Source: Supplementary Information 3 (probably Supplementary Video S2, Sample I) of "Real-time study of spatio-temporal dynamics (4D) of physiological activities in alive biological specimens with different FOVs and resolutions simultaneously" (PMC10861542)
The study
The authors build a light-sheet microscope with a tuneable pulsed laser and two detection arms, which records one specimen at two magnifications at once. They test it on Drosophila embryos, mouse embryos and HeLa cells.

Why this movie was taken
It is the younger of two live Drosophila embryos filmed to follow the tracheal (airway) system, at about stage 10 to 11 at the start (the paper is not consistent). GFP is driven by btl-Gal4 (btl-Gal4,UAS-gfp>UAS-gfp) to mark tracheal cells; the colour bar gives intensity, 0 to 255. The embryo is dechorionated, on an agar-coated coverslip under halocarbon oil. Left: 11.11x, wide view. Middle: 22.22x, part of the same embryo. Right: a grey version of the 22.22x view with coloured outlines, labelled "Tracings of branches". One image every 5 min, 0 to 60 min on the printed clock. Scale bars 50 µm. The paper does not name the large bright central structure.

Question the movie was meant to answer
Do the position and shape of the GFP-marked tracheal structures change over the hour, and what can be seen at each magnification?

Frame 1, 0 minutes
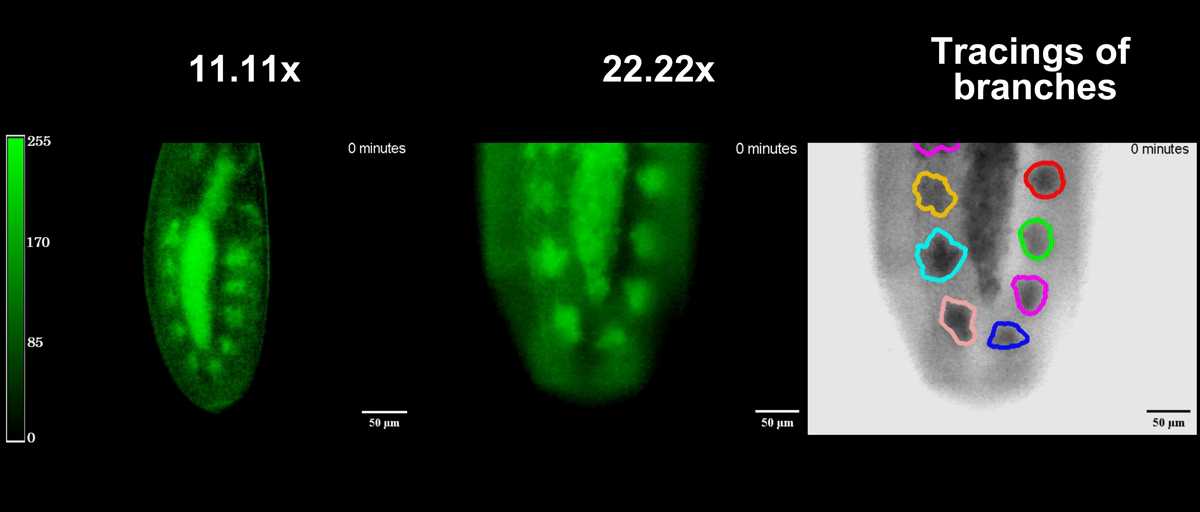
The embryo is building its airways, and the GFP marks cells in which the promoter of breathless, the FGF receptor gene, drives Gal4. From other work, ten ectodermal placodes per side, one per segment, sink inward as sacs of roughly 80 to 90 cells after a final division (PMC6707767). Nearby cells then secrete the FGF ligand Branchless, and the tracheal cells with the strongest receptor signalling lead each branch toward it, pulling followers behind. Branches grow by migration, rearrangement and shape change, with almost no further division, and later fuse with neighbouring segments into a continuous network.

Here the system is still segmental. Tracheal cells form about ten separate clusters in the wide view, in two rows that meet at the embryo's tapered end as one U-shaped chain. Ten is the number for one body side, and a side view of a stage 11 embryo with an extended germ band shows ten such clusters (PMC8803062). So this is probably one flank of a germ band folded around the posterior end. Most clusters are compact and no dorsal trunk joins them, but a few have angular edges, perhaps the first buds. That fits placodes invaginating or just starting to branch, around stage 10 to 11; the blur hides individual cells and fine protrusions.

The bright central mass is unlikely to be tracheal. It is probably autofluorescent yolk between the two limbs of the germ band, though other GFP-expressing tissue is possible.

The hour of filming asks whether these clusters shift, elongate or begin to connect; whole-embryo movements could also carry them along.

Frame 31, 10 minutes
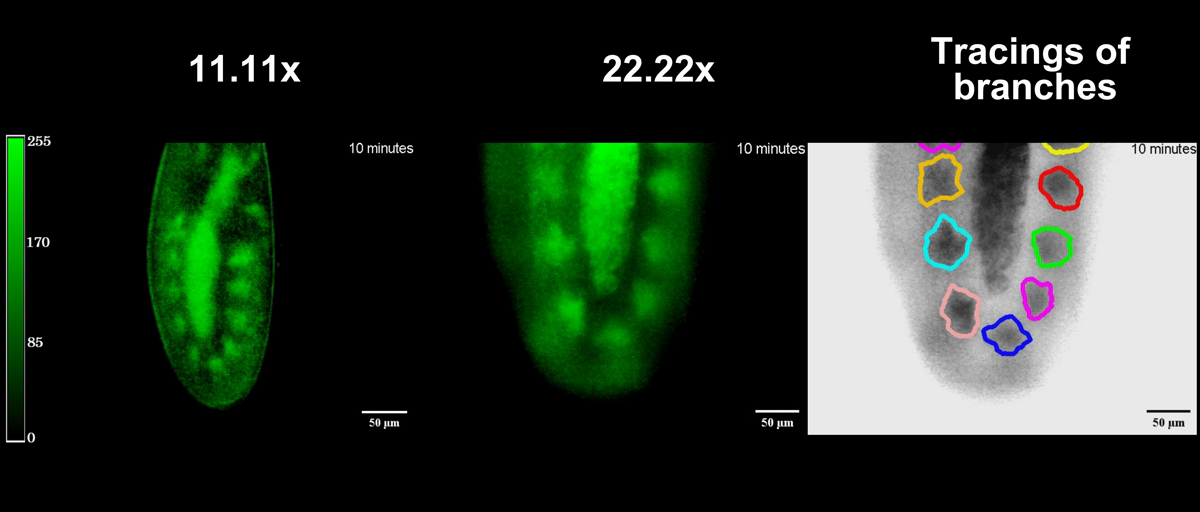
The tracheal clusters are mostly being carried by the surrounding tissue rather than reaching toward each other. Relative to the embryo's tapered end, one limb of the chain has moved a few micrometres away and the other a few micrometres toward it, yet neighbours keep nearly the same spacing. Cells migrating toward their own Branchless sources should instead stretch clusters and narrow the gaps. Opposite motion along two limbs of one folded chain fits germ-band movement around the posterior end, probably the start of retraction. A roll explains it less well, but the shift is small, and the whole embryo also drifts sideways by about 5 µm, which accounts for part of the advancing limb's apparent outward shift.

The clusters remain separate. The angular one beside the yolk-like mass keeps its pointed edge, consistent with an early bud, but it has not clearly lengthened. Other outlines change without a steady direction, so they are weak evidence of branching.

The central mass becomes brighter and broader at higher magnification but not in the wide view, so it has probably shifted relative to the light sheet rather than gained GFP.

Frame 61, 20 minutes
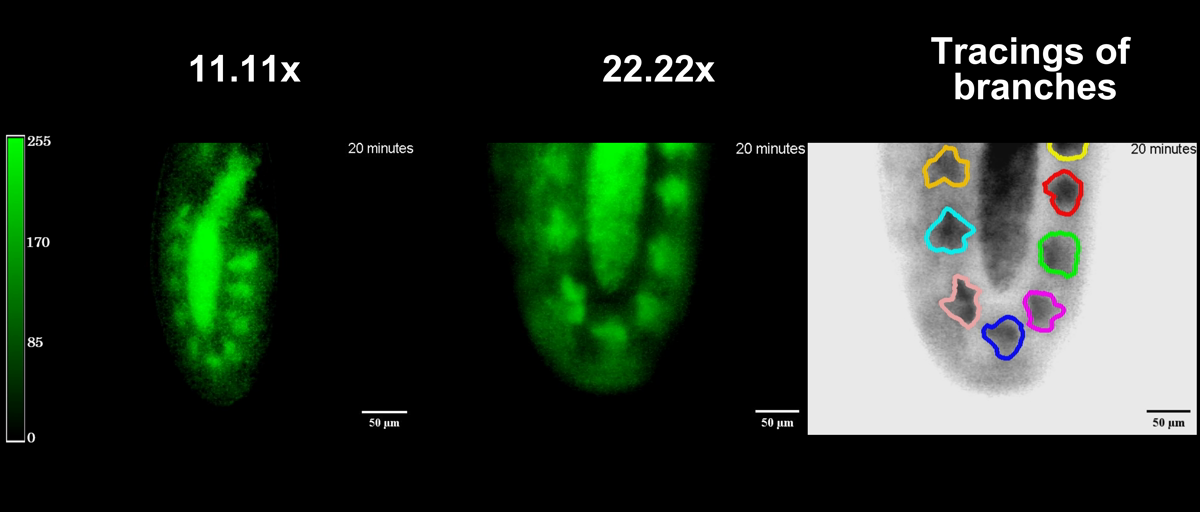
The germ band keeps sliding around the posterior end, and the tracheal clusters travel with it. By the wide view's scale, the departing limb has moved roughly 8 µm farther from the tapered end, while clusters on the other limb have advanced by about 3 to 7 µm. A curved GFP-marked band beyond the last cluster of the advancing limb, probably marking the caudal end of the germ band, has also moved about 6 µm toward the tip. That the chain and its end move together supports early retraction over a brief jolt. The cluster at the tip barely moves, and no gap closes, so fusion has not begun.

Some tracheal cells may now be reorganising within their clusters. The last cluster of the advancing limb broadens sideways in the wide view. The first cluster of the departing limb, next to the tip, becomes two-lobed, about a third longer and a fifth narrower. Early budding toward Branchless would look like this, but most of that change comes in one five-minute step, so a changed optical section could contribute.

The central mass now brightens in the wide view as well, while the embryo's rim fades. Such opposite changes again favour a shifted section over new GFP, although reporter build-up in the clusters could contribute.

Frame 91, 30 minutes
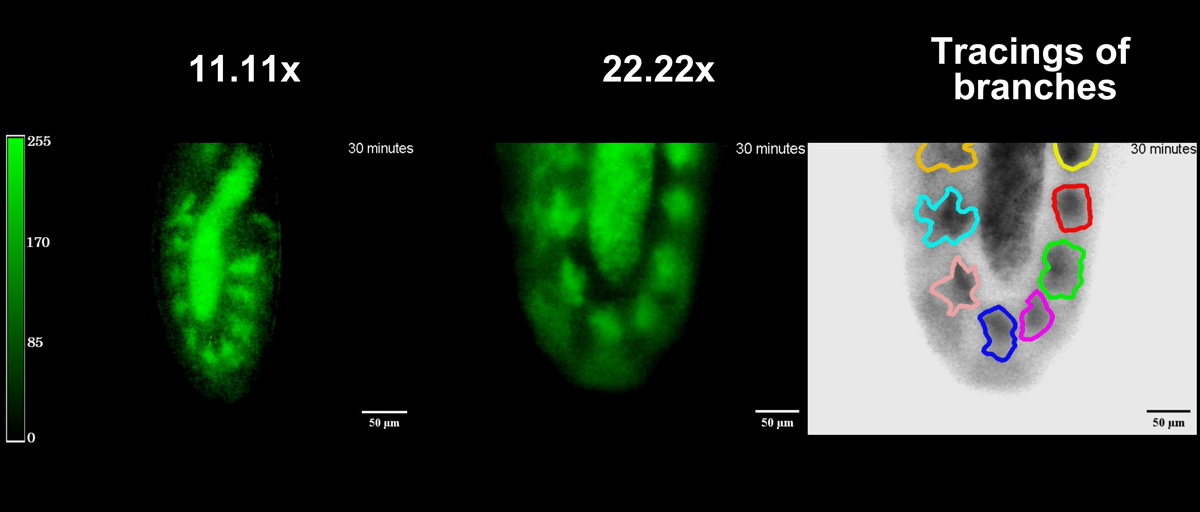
The folded chain of tracheal clusters keeps moving around the embryo's tapered end. By the wide view's scale, one limb moves away by roughly 9 µm and the other advances by about 5 µm. The curved band at the probable caudal end of the germ band follows at about 7 µm, and the tip cluster edges from the advancing limb toward the departing one. This is best read as a side view of the germ band retracting around the posterior end, carrying one flank's placodes. From other work, retraction needs the amnioserosa, whose lateral cells pull on the crook of the folded germ band (PMC9574642); this movie does not mark those cells.

Local branching is also more credible. The first cluster of the departing limb stays narrow and more than twice as long as wide through the interval, with one lobe toward the flank, consistent with primary branches budding toward Branchless. The tip cluster changes from transverse to oblique, perhaps merely turning with the tissue. Neighbouring outlines at the tip nearly touch, but dim gaps remain, so fusion is not shown.

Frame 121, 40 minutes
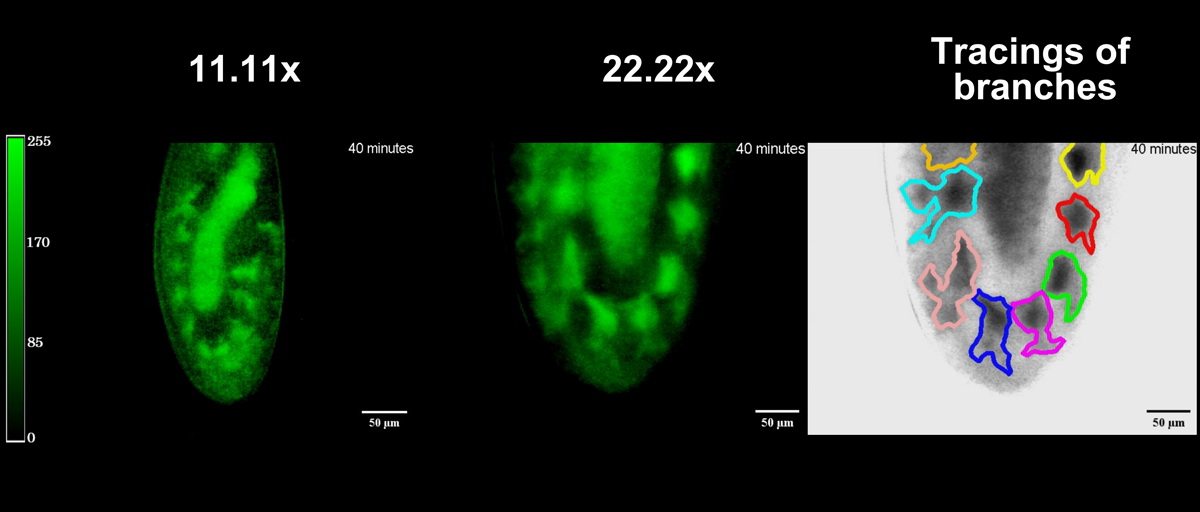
The tracheal clusters are probably switching from compact sacs to branching units. By 35 minutes, several gain narrow extensions that persist or sharpen by 40, mostly on the side facing the embryo's surface: the upper departing cluster gains a flank lobe, the next forks, and the tip clusters send processes toward the end. If this is a folded germ band seen from the side, outward means ventral, so these may be lateral-trunk or ganglionic buds following Branchless. Such repetition along the chain favours patterned outgrowth, but the higher-magnification view also sharpens in the same five minutes, probably exposing extensions that already existed.

Tip clusters now approach one another along their inner edges, and by 40 minutes a faint, narrow arc of GFP runs between two of them. Contact is plausible, but fusion or a shared lumen is not resolved. The first cluster of the departing limb has become nearly three times as long as wide, stretched along the limb.

The folded chain moves faster: by the wide view's scale, one limb leaves the tip by roughly 10 to 13 µm and the other advances about 6 to 8 µm, with the probable caudal end of the germ band moving about 12 µm. The yolk-like mass also withdraws about 15 µm, widening the dark space, so inner tissues probably move with germ-band retraction.

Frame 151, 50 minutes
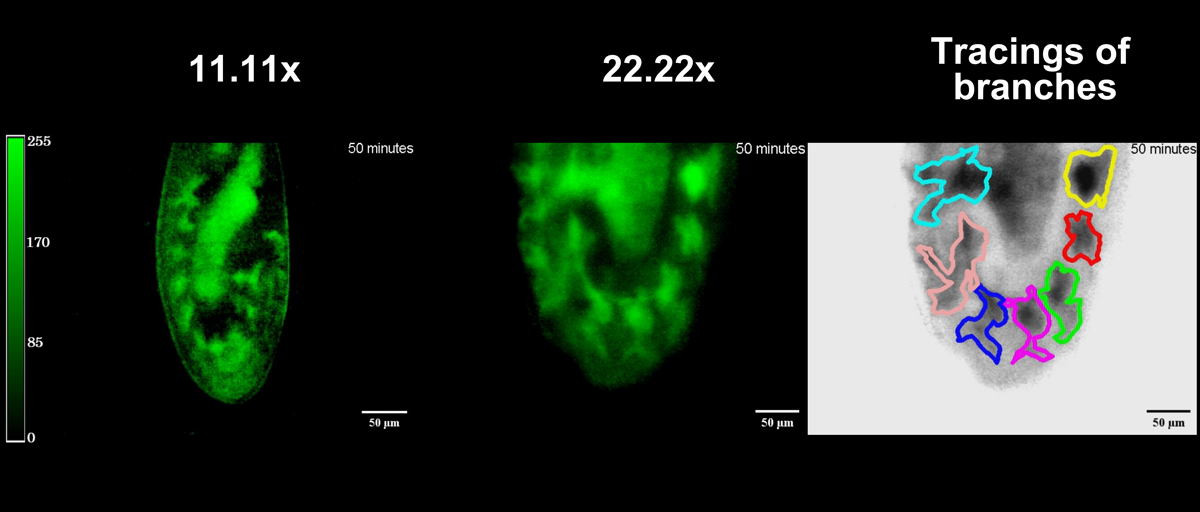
The tracheal clusters now reach toward their neighbours as well as budding outward. By 45 minutes a thin arc of GFP-marked cells clearly joins the inner ends of two tip clusters, and by 50 it extends to the next cluster on the advancing limb. On the other side, the first departing cluster tapers into a thin strand that meets the tip cluster's drawn-out end. Cells leading anterior and posterior dorsal-trunk buds toward Branchless would produce this, since the inner edge is dorsal if this is a folded germ band. Contact is likely; fusion remains unshown.

Germ-band movement alters the distances these buds must cross. The chain still circulates around the tip, with the first tip cluster turning onto the departing limb. On the arriving side, neighbouring clusters close by about a fifth. On the departing side, the gap spanned by the thin strand does not close and is about a quarter wider than at the start, so that strand may be partly stretched as well as grown.

A rounded cluster on the advancing limb is traced as four-cornered at 50 minutes, but its GFP mainly becomes longer and narrower, so several buds there are not shown. The forked outward process on the departing limb is also weak evidence, because its tracing disappears at 45 minutes and returns. The yolk-like mass narrows and withdraws; its bright link to a departing cluster is probably overlap in depth.

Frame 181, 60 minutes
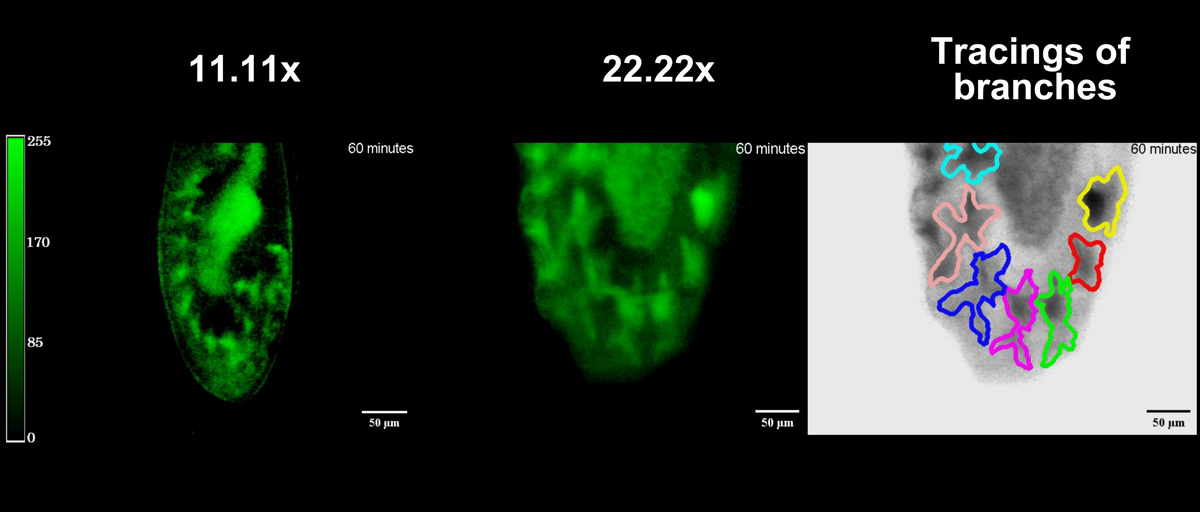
The tip clusters are probably laying out a dorsal trunk. The thin bridge of GFP-marked cells along their inner ends persists through 55 and 60 minutes and becomes sharper as the first tip cluster loses its compact shape and spreads into the arc. The link stays slender between the last two clusters, which have moved closer together again. Short spikes now point from these two clusters into the dark space, plausibly dorsal branches, if that space is the amnioserosa side. The outward fork also persists, so one sac now appears to extend several primary branches. From other work, dorsal-trunk cells contact their neighbours at stage 12, while fusion cells then build the shared lumen (PMC5028017); a thin bridge suggests contact, not a shared lumen.

The strand toward the departing cluster persists but is dim, because that whole part of the chain fades, so its junction is uncertain.

The chain keeps circulating: by the wide view's scale, the departing limb moves another 10 to 13 µm, carrying its last traced cluster partly out of view. The curved band at the probable caudal end of the germ band advances about 15 µm, its fastest step, as expected for retraction. The yolk-like mass loses its bright link, supporting overlap in depth. Over the hour, both magnifications show displacement, but the fine bridges are clear only at the higher one.

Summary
Tracheal cells build the airways from segmental sacs, by migration and shape change toward Branchless, while morphogenesis moves the tissue carrying them. At 0 minutes, about ten GFP-marked clusters are mostly compact and separate. They form one chain folded around the tapered, probably posterior, end, as expected for one flank of an extended germ band. Through 20 minutes, most movement is passive: one limb advances toward the tip, the other leaves it, and spacing barely changes. The motion then speeds up. By 60 minutes, departing clusters have moved about one and a half cluster spacings, and a curved GFP-marked band beyond the advancing limb's last cluster, probably the caudal end of the germ band, has come toward the tip by a similar distance. Germ-band retraction explains this better than a roll.

The first departing cluster elongates from 20 minutes. Repeated narrow extensions appear by 35 to 40, and multi-armed clusters by 50 to 60. A thin GFP-positive arc along the tip clusters' inner, probably dorsal, edge is faint at 40, clear by 45, joins three clusters by 50 and persists to 60, suggesting an early dorsal trunk. Fusion and a shared lumen are not shown. The central, probably yolk-filled, mass withdraws from the tip.

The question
Yes, the tracheal structures change both position and shape, but the movie answers only partly. Displacement is clear: comparing 0, 30 and 60 minutes shows clusters circulating around the tip. Shape change is well supported between 0 and 50 to 60 minutes, when compact sacs become multi-armed. Its timing and extent are less certain, because section and sharpness change, notably at 35 minutes, and hand-drawn tracings fluctuate. The wide view places the whole chain, its caudal end and the central mass; the higher magnification reveals extensions and bridges, but not individual cells or lumens. The two views differ about 1.9-fold in size yet carry equal scale bars, so absolute distances, given here by the wide view, are unreliable. One embryo gives no measure of variation.

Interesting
First, clusters branch while the tissue beneath them moves. Neighbours arriving at the tip close by about a third from 40 to 60 minutes, while the gap just past the tip stays widened and is spanned by a thin strand. Retraction may bring some buds within reach and stretch others, or the processes may merely coincide. Coincidence is clear, causation a guess. Imaging membranes and tracheal nuclei together, then locally blocking retraction by ablating amnioserosa, would test this.

Second, extensions appear on both inner and outer edges, and inner ones line up at the tip from 45 minutes. This may reflect separate Branchless sources for dorsal-trunk and ventral branches. I am moderately sure of the extensions, less of their identities. A Branchless reporter with branch-identity markers, and branchless mutants, would test this.

Third, the last traced cluster on the advancing limb, the tenth in the chain and so perhaps the most posterior placode, is much brighter than its neighbours at 50 to 60 minutes at higher magnification. In the wide view it is only about a sixth brighter than the next cluster, so depth may explain much of this, though stronger btl-driven expression or denser packing is possible. Confidence is low. Full-depth stacks with a nuclear reference and a posterior-segment marker would distinguish these.

